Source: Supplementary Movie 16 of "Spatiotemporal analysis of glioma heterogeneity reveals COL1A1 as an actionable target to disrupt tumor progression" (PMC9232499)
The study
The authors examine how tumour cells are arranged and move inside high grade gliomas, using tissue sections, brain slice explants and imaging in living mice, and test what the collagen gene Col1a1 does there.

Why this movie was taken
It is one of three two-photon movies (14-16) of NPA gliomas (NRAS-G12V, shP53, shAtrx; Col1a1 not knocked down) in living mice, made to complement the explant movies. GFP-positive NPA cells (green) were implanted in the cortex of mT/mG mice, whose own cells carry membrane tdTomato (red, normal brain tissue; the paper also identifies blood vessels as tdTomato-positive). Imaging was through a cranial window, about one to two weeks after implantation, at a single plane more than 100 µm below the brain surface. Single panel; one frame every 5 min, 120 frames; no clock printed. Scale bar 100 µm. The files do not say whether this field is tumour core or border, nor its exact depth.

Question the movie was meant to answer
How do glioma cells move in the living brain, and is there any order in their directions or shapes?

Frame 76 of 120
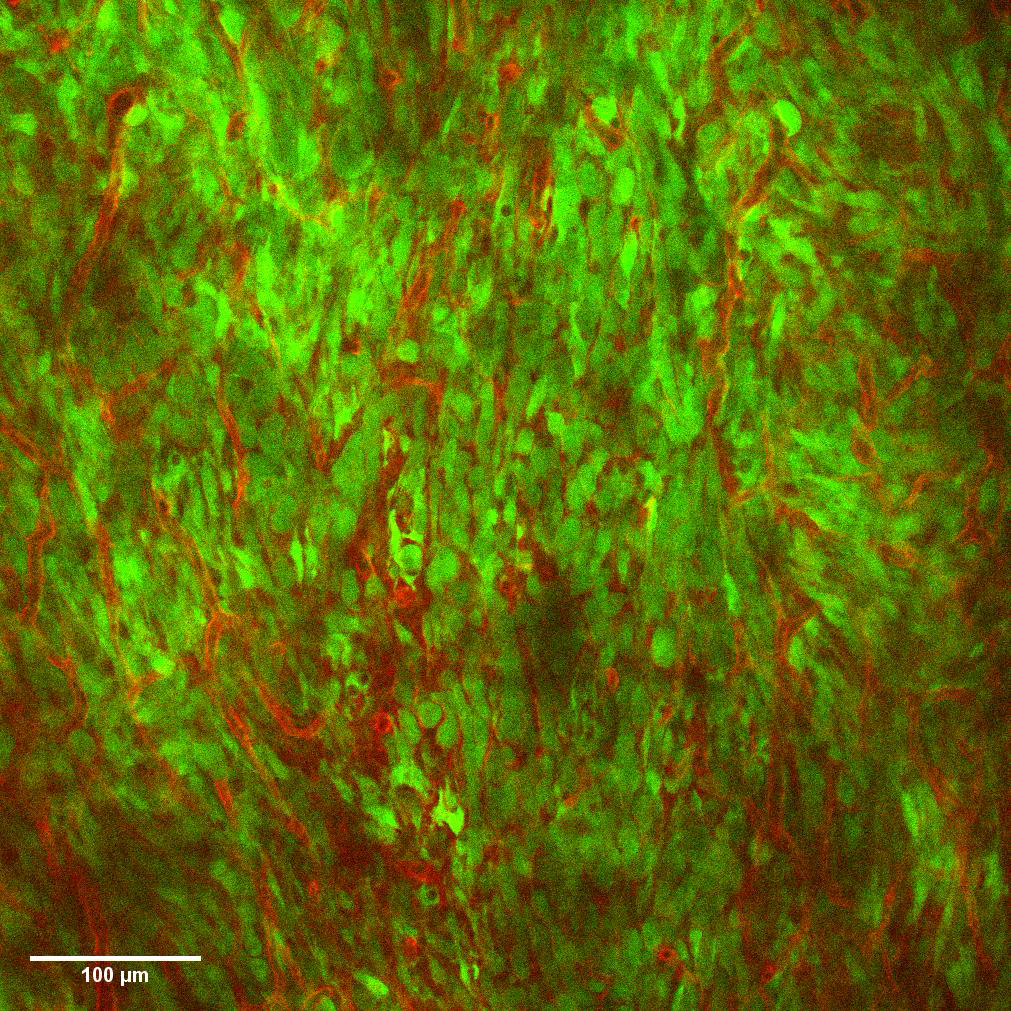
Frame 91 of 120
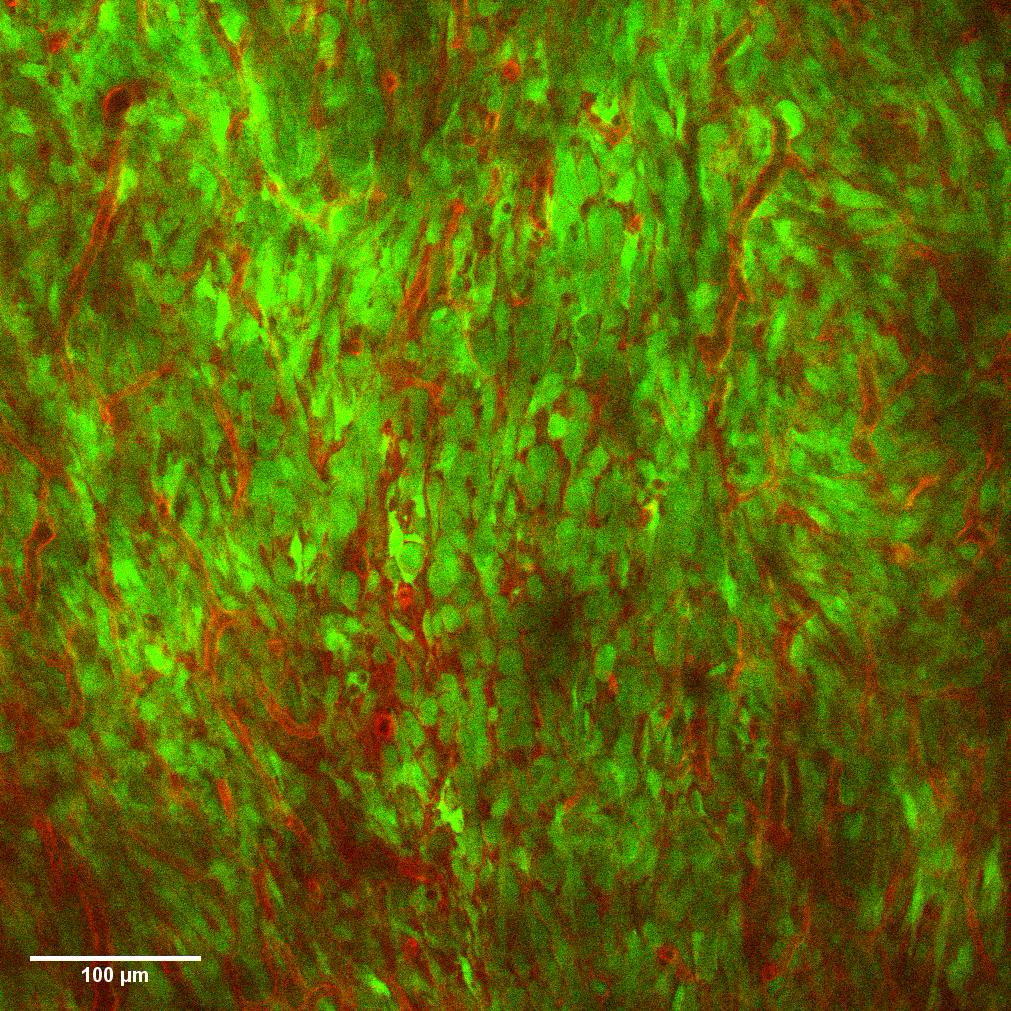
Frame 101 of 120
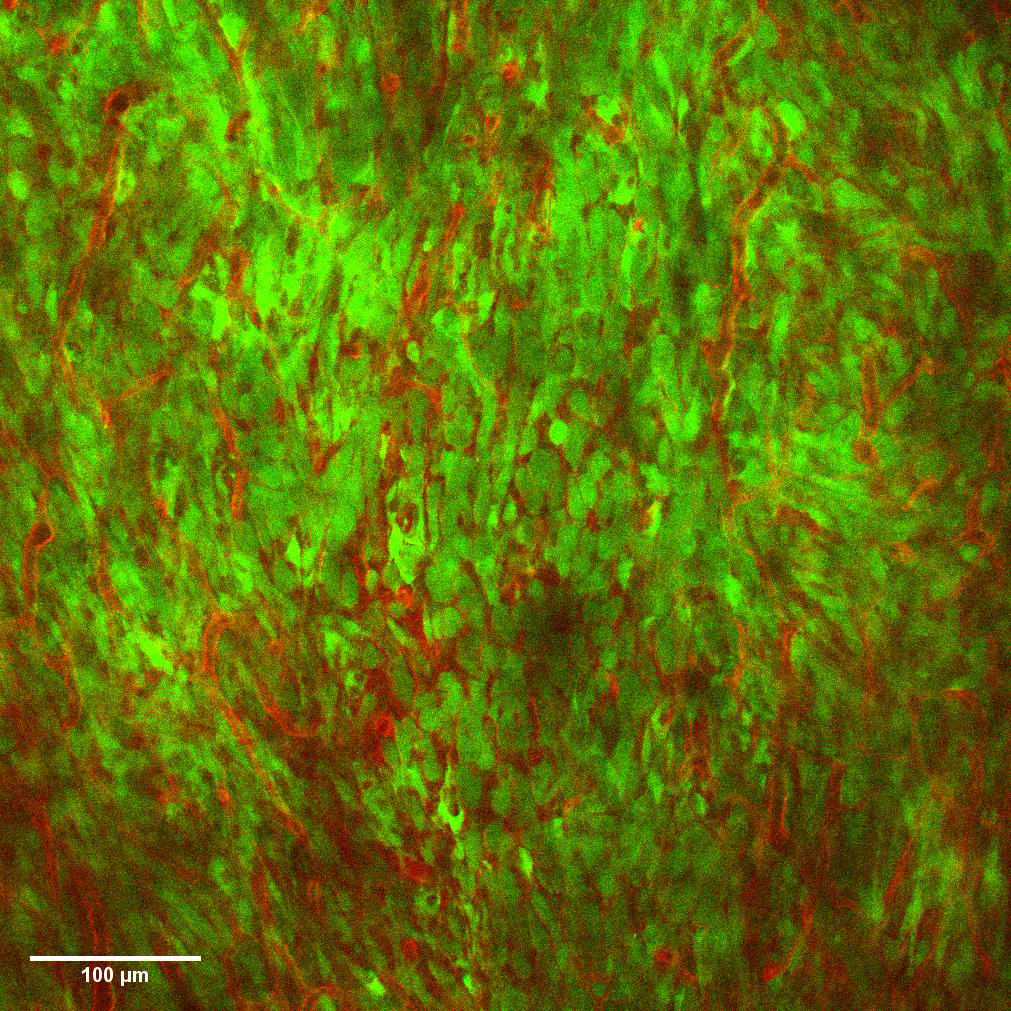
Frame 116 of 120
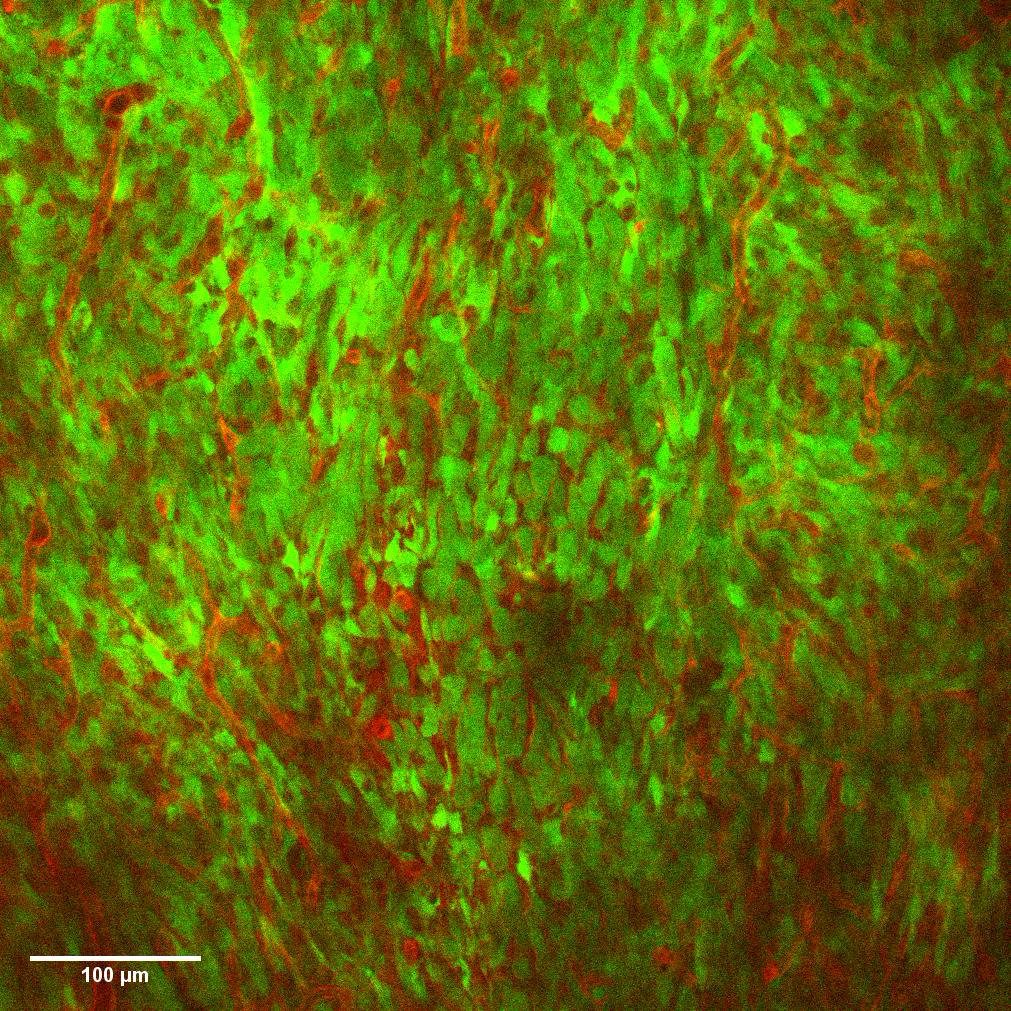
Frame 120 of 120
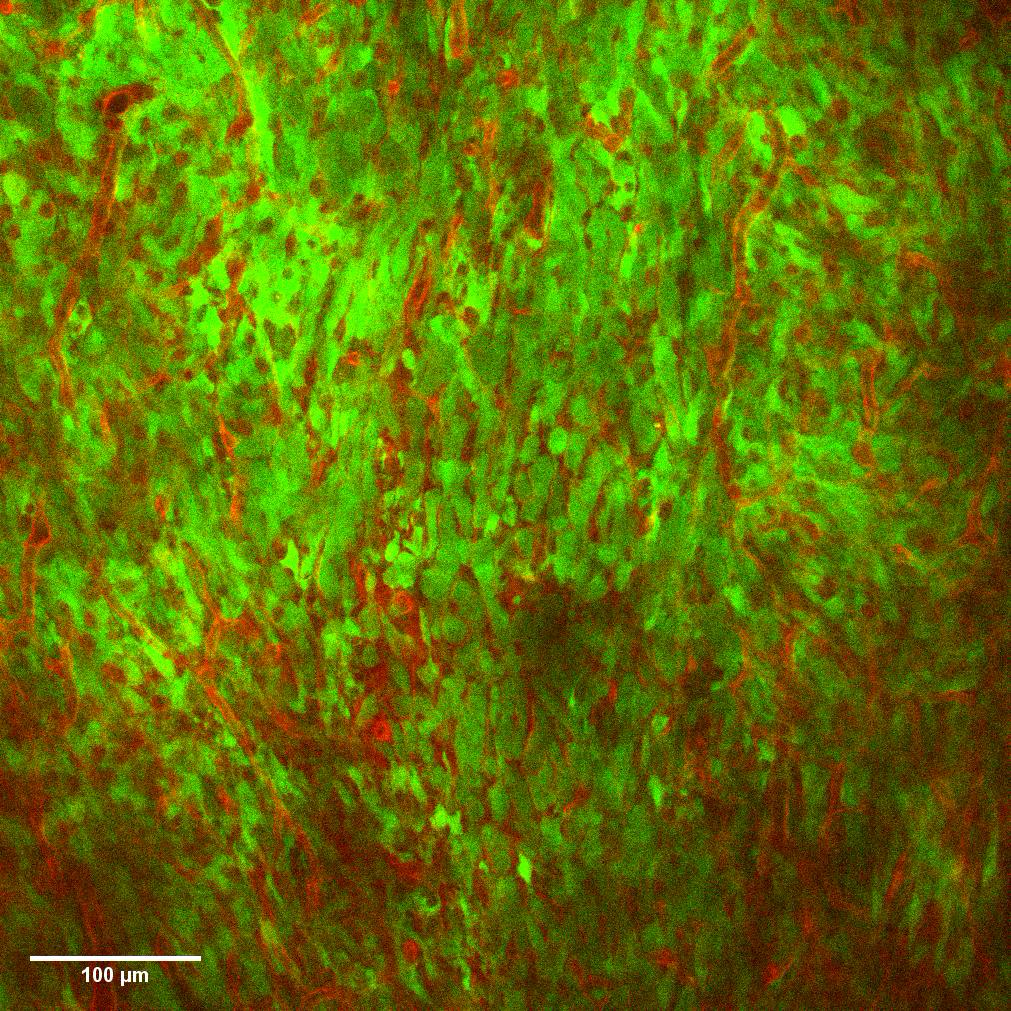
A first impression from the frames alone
A compact glioma mass becomes perforated by rounded, GFP-poor gaps late in the recording. Seen: the mass is nearly solid around frames 92-101. Rounded gaps, mostly 6-10 µm by my earlier measurement, are crisp by frames 116-120, while regional axes persist. My notes found no extra tdTomato in the gaps and no comparable rise in the companion movies. Inference: swollen interstitial space, vacuolating cells, or GFP-negative tumour cells. An ischaemic or light-induced stress response could also perforate a tissue this way, and so could a depth change, since vessels change section too.

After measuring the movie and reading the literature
Late round dark spots in a glioma
In roughly the last hour of one 10-hour recording of a tumour in a living mouse, small round spots lacking the tumour's green label rise from about 100 to 170, yet the total dark area does not grow, so the tumour was not shown to open up; a slow slip of focal depth or the rounding of unlabelled cells could each explain it, and neither was tested directly.

The late round dark spots are real in this one field, but a solid mass becoming perforated is not what the pixels show. What caused the spots cannot be tested here, because no depth, perfusion, death or cell-type record accompanies the movie.

Seen: spots lacking the green tumour label, about 6 µm wide at half depth, number roughly 75-107 until about frame 104 and reach 170 at frame 119. A separate segmentation also rises, from 24-45 compact objects to 43-61. Implanted test spots were recovered at a low but steady rate, so image quality did not create the trend. None of three companion movies shows the rise, but all are shorter than the time at which it happens here.

Two results oppose opening of the tissue. GFP-poor area is flat, 11.7% at frame 99 and 11.6% at 119, where swelling should have added area. And 49 of 161 tracked spots that are clearly new gain a little red, 7.7 ± 1.9 grey levels at the centre, against the note of no extra tdTomato. Host membranes would do that; this is inference. Only 17 of the 49 lie in the upper-left quadrant.

Spots stay in place and darken over about 45 minutes, so cells crawling in are unlikely. A slow depth slip leads at about 45%: the nearby vessel changes section, sideways drift quickens after frame 97, 14-frame similarity falls, and 10 of 101 spots vanish against 32 of 632 earlier. Much speaks against it. Consecutive frames are most alike at the end, the similarity loss equals only 3-4 µm, a larger change at frames 73-81 brought no spots, and the turnover test is lenient. In-place rounding of unlabelled cells, about 30%, is visible in some sequences, but 23 of 54 late round spots came from elongated ones, a smaller share than in three control windows. Vacuoles or swelling keep about 15%, since another 23 of 54 had no dark precursor.

Fig. S36 shows this movie, tumour core at 145 µm, with no mention of gaps. The paper does report macrophages and microglia inside these fascicles, so unlabelled bodies are expected. Vacuoles known in glioblastoma cells are drug-induced. What remains is an unexplained late rise in one field; repeated short z-stacks would settle it.

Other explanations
1. In-place rounding of unlabelled host cells, ~30%. For: some gallery rows show an elongated red-brown body becoming round; area constant; stationary; red gain. Against: of late round objects 23 of 54 overlie an elongated/irregular dark object 18 frames earlier, a lower share than in control windows (16/27, 19/32, 15/37), and the excess is in objects with no dark precursor (23/54 versus 3/27, 7/32, 10/37). Cell type, stress and death untested: no marker.
2. Interstitial swelling or vacuoles in tumour cells, ~15%. For: gradual onset in place; several spots inside uniformly bright green, one with a bright dot; no dark precursor in 23 of 54. Against: flat dark area; red gain in the 49 new spots. Small vacuoles balanced by loss of other dark area are not excluded.
3. Host leukocytes arriving, ~7%. For: size; occasional red-rimmed ring. Against: spots fade in without moving.
4. Detection or display artefact, ~3%. Against: flat implant recall; visible by eye.
Ischaemic or light-induced stress could underlie 1 or 2; no perfusion or death signal exists. Tissue motion did not stop.

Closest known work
Nearest opened: PMC9232499 (source paper) reports macrophages/microglia inside NPA tumour fascicles in fixed tissue. Same tumour, so GFP-negative bodies are expected; it does not describe their number or shape over time. Left as new: only an unexplained late rise in one field.
PMC8341626 (opened, passages): unlabelled cells seen as dark shapes by two-photon; same optical principle, different label and tissue (bone marrow, lymph node).
PMC10995506 (opened, passages): ATR inhibition gives large vacuoles in glioblastoma cells and dextran uptake in vivo; resembles the vacuole rival, but drug-induced.
Not opened, search abstracts only: PMC3118192 and PMC6335761 (drug-induced vacuolating death of glioblastoma cells); PMC6305551 (hypoxic swelling in brain slices); PMC6513965 (anaesthesia and photodamage alter microglial motility); PMC9798303 (amoeboid macrophages in glioma core).

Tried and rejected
The first single-frame detectors were noisier: one rose from 55-83 to 96-124, a stricter one from 9-26 to 23-33 late in the movie; 3-frame means with an all-sector test replaced them. Arrest of tissue motion was checked by lag correlation and not found: 8-frame similarity in green stays at 0.83-0.88. Comparing gap red with a vessel lumen was uninformative because wall glow raises the lumen reading. Rounding of elongated strips did not exceed control windows. Not runnable: depth, perfusion, death and cell-type tests.

